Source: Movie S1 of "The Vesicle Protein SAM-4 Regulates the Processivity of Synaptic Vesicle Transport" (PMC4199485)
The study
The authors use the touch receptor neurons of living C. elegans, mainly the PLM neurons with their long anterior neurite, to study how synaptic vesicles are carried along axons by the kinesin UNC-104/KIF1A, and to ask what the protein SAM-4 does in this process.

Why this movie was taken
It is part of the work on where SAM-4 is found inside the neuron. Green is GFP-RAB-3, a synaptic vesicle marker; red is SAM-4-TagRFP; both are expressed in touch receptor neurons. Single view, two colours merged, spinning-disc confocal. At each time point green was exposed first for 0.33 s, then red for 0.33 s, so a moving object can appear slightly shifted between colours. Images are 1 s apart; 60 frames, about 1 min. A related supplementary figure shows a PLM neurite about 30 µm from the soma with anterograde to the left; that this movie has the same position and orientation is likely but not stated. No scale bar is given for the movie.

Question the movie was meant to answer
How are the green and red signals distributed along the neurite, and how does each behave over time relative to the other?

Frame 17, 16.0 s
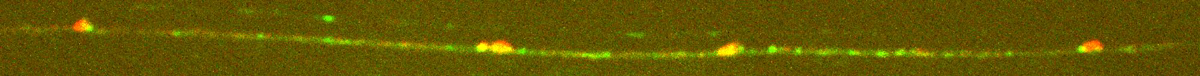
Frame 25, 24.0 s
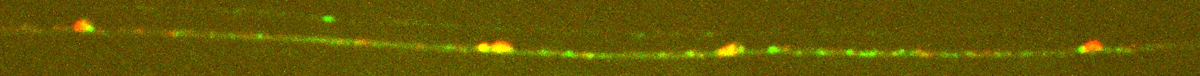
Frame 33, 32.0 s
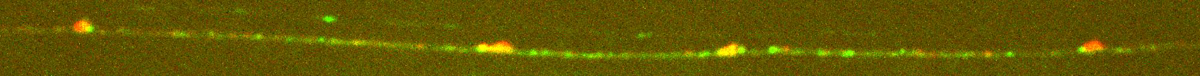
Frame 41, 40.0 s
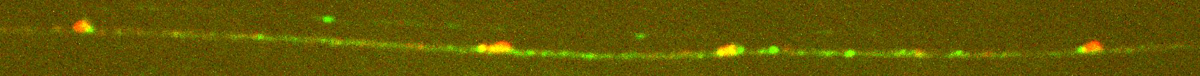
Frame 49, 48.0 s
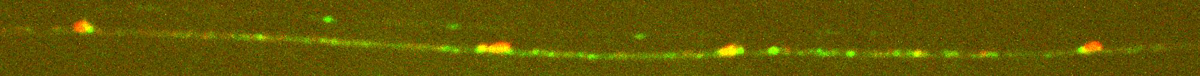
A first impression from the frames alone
SAM-4 stays behind when RAB-3 leaves, at two separate sites. Seen: at the right site, SAM-4 and RAB-3 arrive together by 26 s, RAB-3 then drops, and SAM-4 remains. Left of the central accumulation, RAB-3 turns back at about 28-29 s while a small SAM-4 punctum stays at the halting place and is still detectable for several seconds. RAB-3 left in opposite directions at the two sites. Inference: SAM-4 association with carriers may be reversible, with SAM-4 dropped at stops, or two coupled organelles may separate. If the release is real, SAM-4 could act during only part of a run, which would explain moving RAB-3 without visible SAM-4. Weak SAM-4 was already present at both places, so deposition is not proven.

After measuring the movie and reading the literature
SAM-4 stays when vesicles leave, at two sites
In one living worm axon, at two of 38 examined stops of the vesicle marker RAB-3, a spot of the transport protein SAM-4 stayed in place after the vesicle marker moved away; at one of the two the pair had clearly arrived together, so they can part, but how is untested.

Checks that failed come first. SAM-4 stays after RAB-3 leaves at 2 of 38 stops in one neurite, and the automatic count alone (1 of 37) is no more than chance. Lasting SAM-4 rises seldom coincide with RAB-3 stops (2 of 10, both at the right site). An earlier solo journey of the right SAM-4 spot did not survive a free search: 9 such runs, against 12-17 in shuffled frames. No independent movie exists, because S2 and S3 are the two colours of Movie S1.

What remains is two individual events. On the right, a RAB-3 spot and a SAM-4 spot run together to the left at frames 23-27 and stop. RAB-3 leaves within two frames. SAM-4 flux is 11 before, 416 during and 456 after, and 288 at the end. Two later RAB-3 signals come and go without moving it. The joint run is one of the strongest of 164 RAB-3 runs and beats every time-shifted control. On the left, RAB-3 comes out of the central accumulation, waits and returns. SAM-4 there is -14 before, 120 during and 208 after, back at baseline by frame 46, and none detectable leaves with RAB-3. But this SAM-4 starts to rise before RAB-3 arrives, so joint arrival there is doubtful.

The paper's own statement holds: across the neurite, SAM-4 follows RAB-3 runs far more than chance (13.6 against 5.2). The right event adds that the pair can part. The paper reports only moving together, shows one five-second joint run, and draws SAM-4 fixed to the vesicle.

Why they part is untested. Two coupled carriers separating is the most likely reading (about 50%), because the spot left behind stays compact. Mammalian myrlysin is on lysosomes, and worm PLM has lysosomal-protein carriers that almost completely exclude RAB-3. Chance meeting (30%) is a serious rival, above all on the left. Release of SAM-4 protein onto an anchor (15%) cannot be excluded. There is no marker for the membrane, and flux along the proposed path is not conserved.

The nearest paper opened, PMC11081264, describes distinct carrier types in the same neuron and proposes separation; joining and parting of presynaptic carriers is known in rat neurons. New here is only the individual SAM-4/RAB-3 parting. The deciding test is simultaneous imaging of SAM-4, RAB-3 and a lysosomal marker in several animals, with the stop bleached first.

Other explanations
1. Independent objects meeting by chance in a crowded neurite: about 30%, raised after the checks. For: retention at stops is not above chance (1 of 37); most lasting red rises (8 of 10) have no significant green stop; left red starts to rise before RAB-3 arrives. Against: the right joint run is among the strongest of 164 and beats every time-shifted control. This is the main rival at the left site.
2. SAM-4 protein released from the vesicle at the stop (first reader): about 15%. For: RAB-3 leaves the left site with no detectable SAM-4. Against: free protein should spread, but the spot stays compact; red does not fall at departure. Local anchoring would rescue it; not excluded.
3. Fission of one mixed carrier: included in the 50%; not separable by light microscopy.
4. RAB-3 leaving the membrane while the vesicle stays: about 3%. Against: RAB-3 leaves as a moving spot.
5. Artefact: about 2%. Bleed-through would make red fall with green; on the left outbound track green residual is 60-91 and red only -1 to 11. Bleaching acts the other way; the 0.33 s offset cannot last seconds.

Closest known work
Nearest: PMC11081264 (opened, passages). Same neuron, PLM: SV proteins travel in heterogeneous carriers; CTNS-1 carriers mostly move retrograde and almost completely exclude RAB-3; separation of SV and lysosomal proteins is proposed. Left as new: an individual RAB-3/SAM-4 joint run followed by parting (1 clear event, 1 weaker).
PMC3103415 (opened, passages): SV and active-zone carriers move together, share pause sites and often move separately before or after. Same kind of behaviour; other cargo, rat cortical neurons.
PMC7478246 (opened, passages): myrlysin/BORC on lysosomes; lysosomes and SV precursors mostly move apart in rodent axons, about 5-25% together. No parting at a stop in the passages read.
PMC10527734 (review; opened, passages): nothing on SAM-4 separation in those passages.
PMC4199485 (source; opened): co-movement only.
PMC6890474 (not opened, abstract): RNA granules hitchhike on lysosomes.
Searches did not return the 2017 worm BORC or 2013 ARL-8 capture/dissociation papers; not checked.

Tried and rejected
Solo SAM-4 run at f15-18: claimed in my first version, withdrawn; the free search gives fewer such runs (9) than frame-shuffled data (12-17). Statement that the two sites are the largest red rises in most windows: narrowed; the right site is first in 4 of 7 windows and the left second in 3 of 7. General rule that stops collect SAM-4: rejected (1 of 37). Bleed-through and bleaching: rejected. S2/S3 as repeats: rejected. Flux conservation along one SAM-4 path: does not close. Micrometre scale: not attempted.

